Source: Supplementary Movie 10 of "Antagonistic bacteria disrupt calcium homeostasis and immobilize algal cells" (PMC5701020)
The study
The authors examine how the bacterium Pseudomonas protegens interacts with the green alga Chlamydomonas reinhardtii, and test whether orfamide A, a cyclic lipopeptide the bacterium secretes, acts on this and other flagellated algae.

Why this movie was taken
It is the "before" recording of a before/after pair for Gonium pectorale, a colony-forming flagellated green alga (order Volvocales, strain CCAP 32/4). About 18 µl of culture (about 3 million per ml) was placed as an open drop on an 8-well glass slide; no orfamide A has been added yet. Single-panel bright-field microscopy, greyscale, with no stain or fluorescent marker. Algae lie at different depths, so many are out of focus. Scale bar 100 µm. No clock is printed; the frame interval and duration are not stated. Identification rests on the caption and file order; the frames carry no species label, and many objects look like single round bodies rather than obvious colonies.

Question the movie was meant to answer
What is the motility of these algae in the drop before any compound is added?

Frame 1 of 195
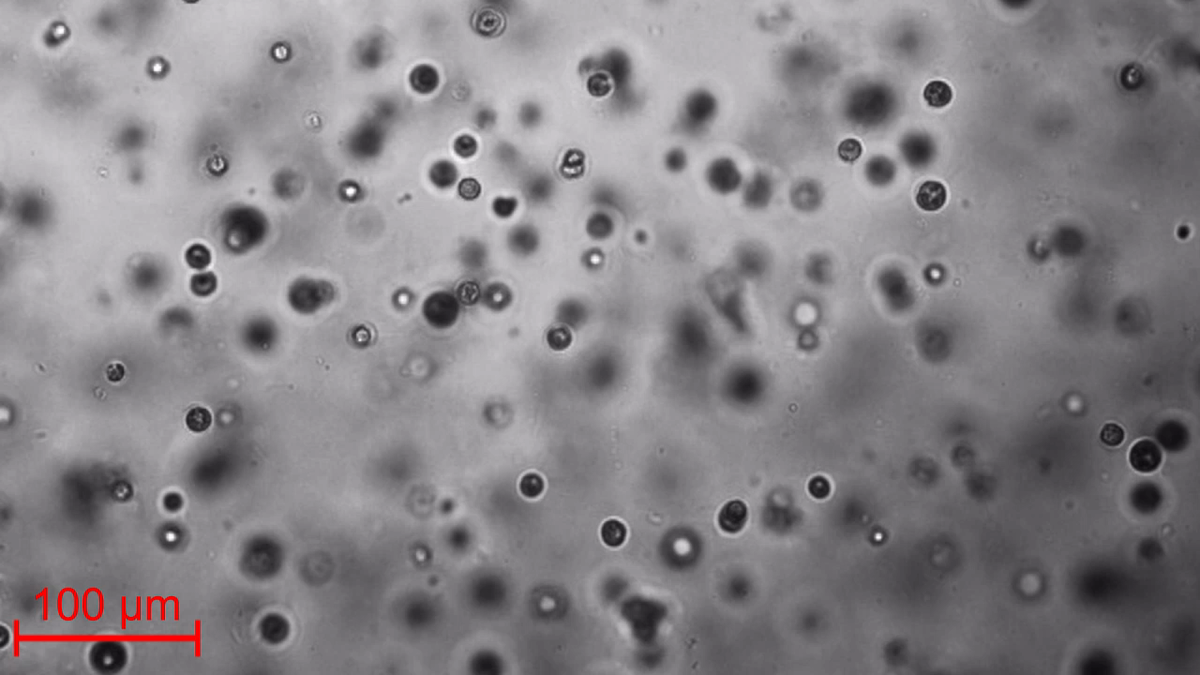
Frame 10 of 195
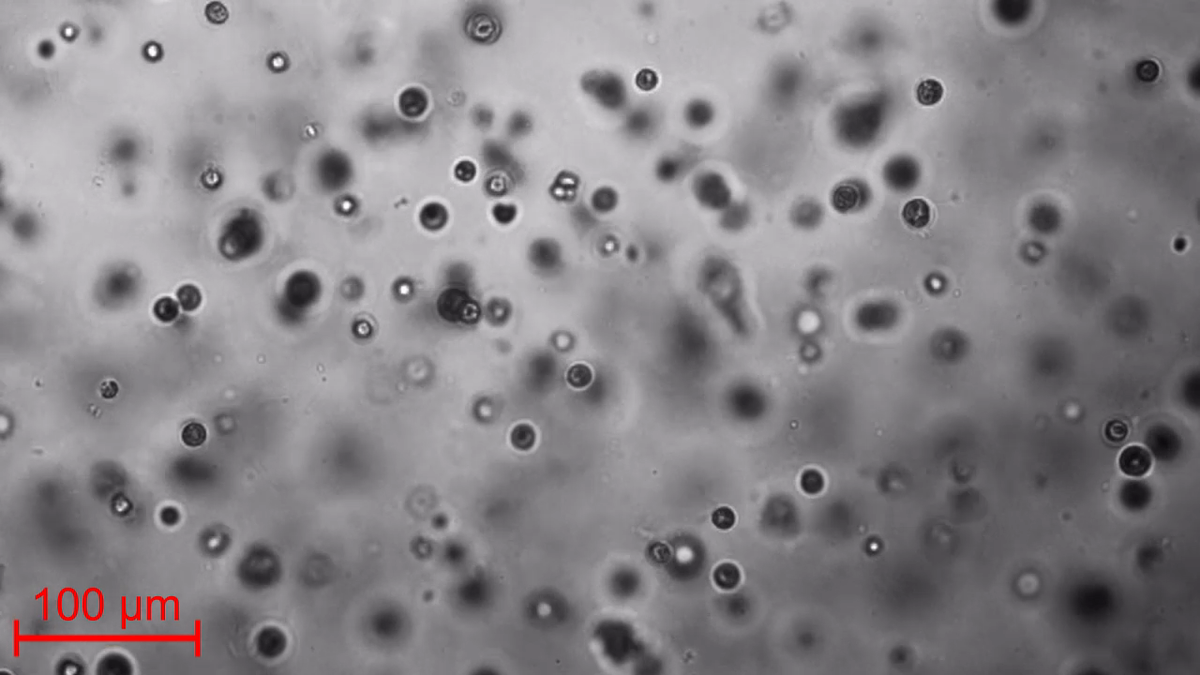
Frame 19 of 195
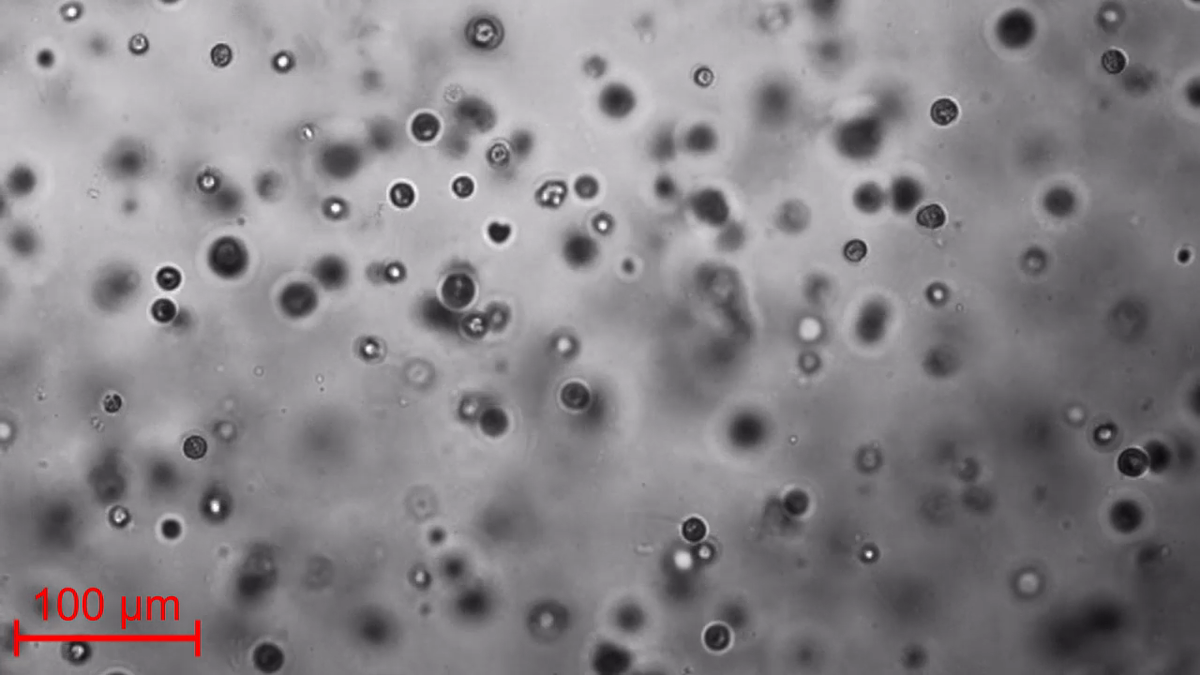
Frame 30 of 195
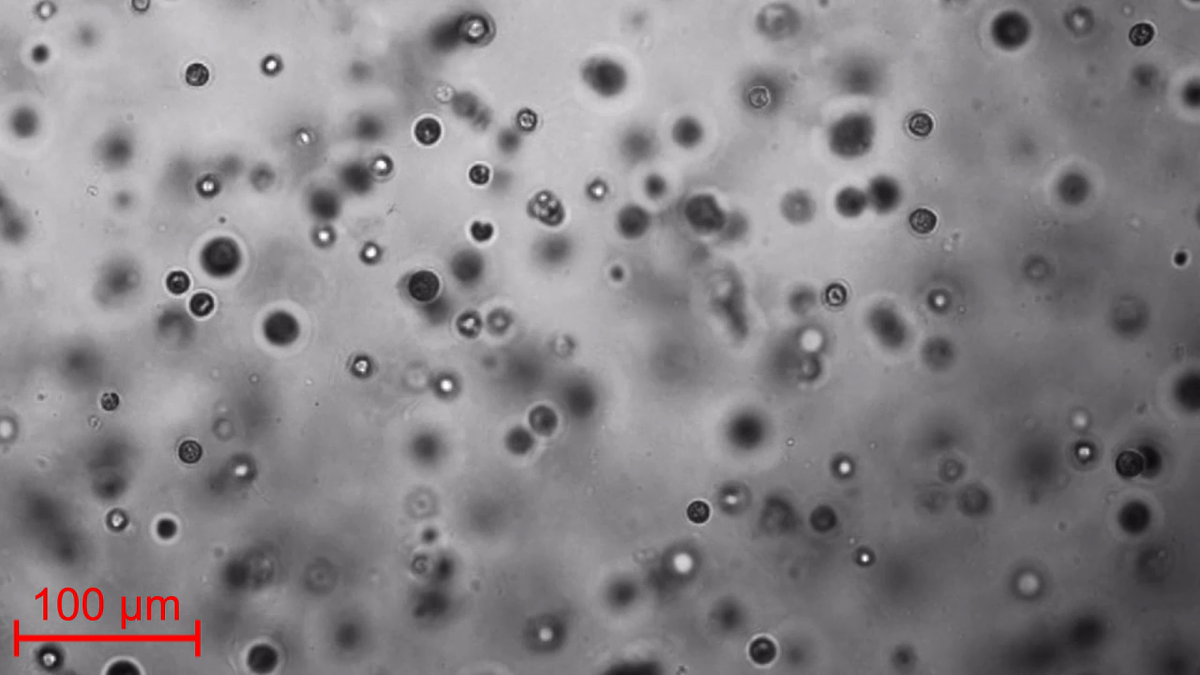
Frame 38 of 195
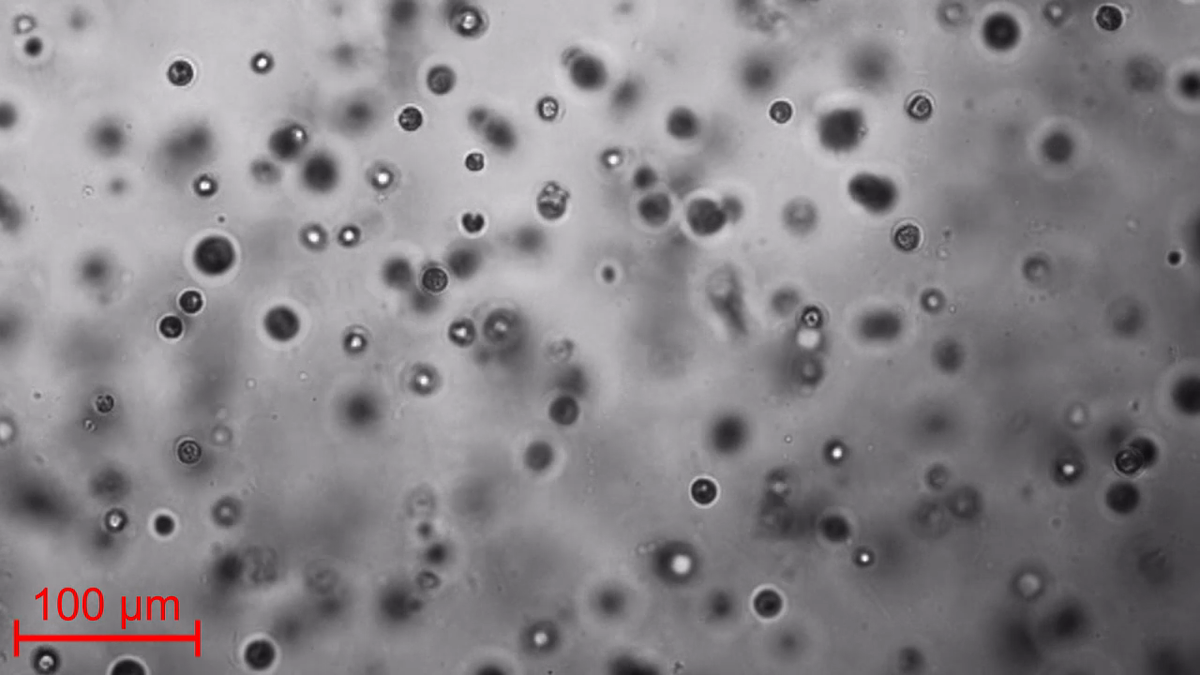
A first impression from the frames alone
About half of the active algae circle, mostly clockwise, and each keeps its handedness. Seen and tracked: about half of the active bodies loop rather than travel. Of 36 long tracks that curved throughout, 33 kept one turning sense in both halves and 30 of these were clockwise. A field-wide eddy is unlikely, because nearby bodies barely move, a minority turn the other way, and the left pair changes sense. Established: Chlamydomonas and Gonium swim along helices. A helix seen end-on with free orientation should show both senses, so a strong bias implies that cells mostly swim one way along the light path, or circle near one surface (air or glass), where handedness is fixed by chirality. The background does not predict this bias. It also offers a more sensitive readout of flagellar asymmetry than net displacement.

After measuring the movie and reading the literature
Looping algae turn mostly clockwise in a drop
In one film of untreated green algae labelled Gonium, many swimming bodies trace small loops, and 30 of the 33 strongest loopers (70 of 92 by a looser rule) turn clockwise on the screen; the cause of the shared direction is untested.

What could not be tested comes first: there is no replicate untreated Gonium drop, no depth calibration, and no known lamp or camera orientation. The one test of travel along the line of sight, by focus, did not support it.

What is seen is firm. Many swimmers in this drop loop, and most loop clockwise on screen. Of 170 active tracks, 33 looped strongly, 30 of them clockwise (p = 1.4e-6). By a looser rule 92 of 207 looped, 70 clockwise. The excess holds in each half of the field and of the movie. Strong loopers kept their sense in both halves in 31 of 33, but without the coherence filter 19 of 67 curving tracks changed sense, so fixed handedness belongs to the strong loopers only. 'About half' holds only for the one-loop rule.

The looping depends on live flagella or something lost with them: after orfamide A no strong looper remains. A shared eddy is unlikely. Loopers' velocities correlate only weakly (0.10-0.14) and equally at all distances, though that small positive value and a common downward drift show some shared motion.

Other species give a mixed answer: Haematococcus 9 of 10 clockwise, Chlamydomonas sp. 9:4 under strict linking (p = 0.27), C. reinhardtii no bias in short tracks. The claim therefore stays with this one drop.

Why clockwise is inference. Gonium and Chlamydomonas swim left-handed helices, and such a helix looks clockwise when it comes toward the viewer. But of the 30 clockwise loopers 11 brightened, 9 darkened and 10 barely changed, so steady approach is not shown. Loopers also sit at very different blur, which argues against one flat surface. I favour nearly flat chiral circling whose axis is biased by light, gravity or an interface, about 65%. The first reader's two causes remain possible, and its 'strong bias implies' is too strong.

The nearest known result is confined C. reinhardtii circling with a shared sense that switches between red and white light. What is left as new is the same kind of bias in an open drop labelled Gonium. The source paper, in the passages, supplement search and figure examined, reports motility only as kept or lost. Most bodies look like single round cells with at least one cluster, so the species rests on the caption.

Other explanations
1. Helices advancing steadily toward the viewer (first reader's light-path idea); about 15%. For: a left-handed swimmer coming toward the viewer looks clockwise, if the image is unmirrored. Against: the focus test did not support it. Of the 30 clockwise loopers, core brightness rose in 11 (rho above 0.3), fell in 9 (below -0.3) and changed little in 10; #4 and #13 go from dark blur to crisp, #7 and #18 the reverse. Core brightness is an uncalibrated and not strictly monotonic depth proxy, so this weakens the rival without excluding it.
2. Hydrodynamic circling beside one flat surface (first reader's other idea); about 12%. For: a surface fixes handedness in bacteria. Against: loopers range in sharpness from 0.55 to 5.9, so not one plane, though a curved drop surface could spread depth.
3. Drop flow, eddy or stage motion; about 4%. For: common downward drift of tracks and the small positive velocity correlation. Against: no distance dependence, static background fixed (one of 33 sampled frames read 2.5 px), no loops in treated bodies.
4. Tracking artefact; about 4%. For: fragments and a likely swap. Against: smoothing sweep and field halves; the mirror control shows only that the measure itself has no built-in sense.
A mirrored camera image would reverse the absolute sense but keep the bias.

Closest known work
PMC9683786 (opened), nearest: confined C. reinhardtii and Pyramimonas circle with a population sense, anticlockwise in red and clockwise in white light, attributed to flagellar asymmetry. Same: shared circling sense. Different: trap walls, other species.
PMC7616084 (opened): Gonium colonies rotate left-handedly and swim helices. Same genus; different because intact colonies in a sealed chamber under red light, with no clockwise excess in the passages read.
PMC7617974 (opened): mechanism of left-handed Chlamydomonas helices.
PMC12053360 (search abstract only): uni1 cells rotate mostly anticlockwise under a coverslip.
Left as new: only the count of clockwise loops in one open drop labelled Gonium.

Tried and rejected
Strong common eddy or stage motion. Built-in sense of the measure (mirror). Dependence on smoothing. One patch or one time window. Steady travel toward the viewer by focus: came out mixed, 11/9/10. C. reinhardtii as replicate: no loopers, 52:51, short tracks. After orfamide, the few weakly turning tracks leaned anticlockwise, 5:15. A check failed (syntax error) and a check gave no output; both were redone. A folder (other5) that I had not opened was glimpsed and not used.

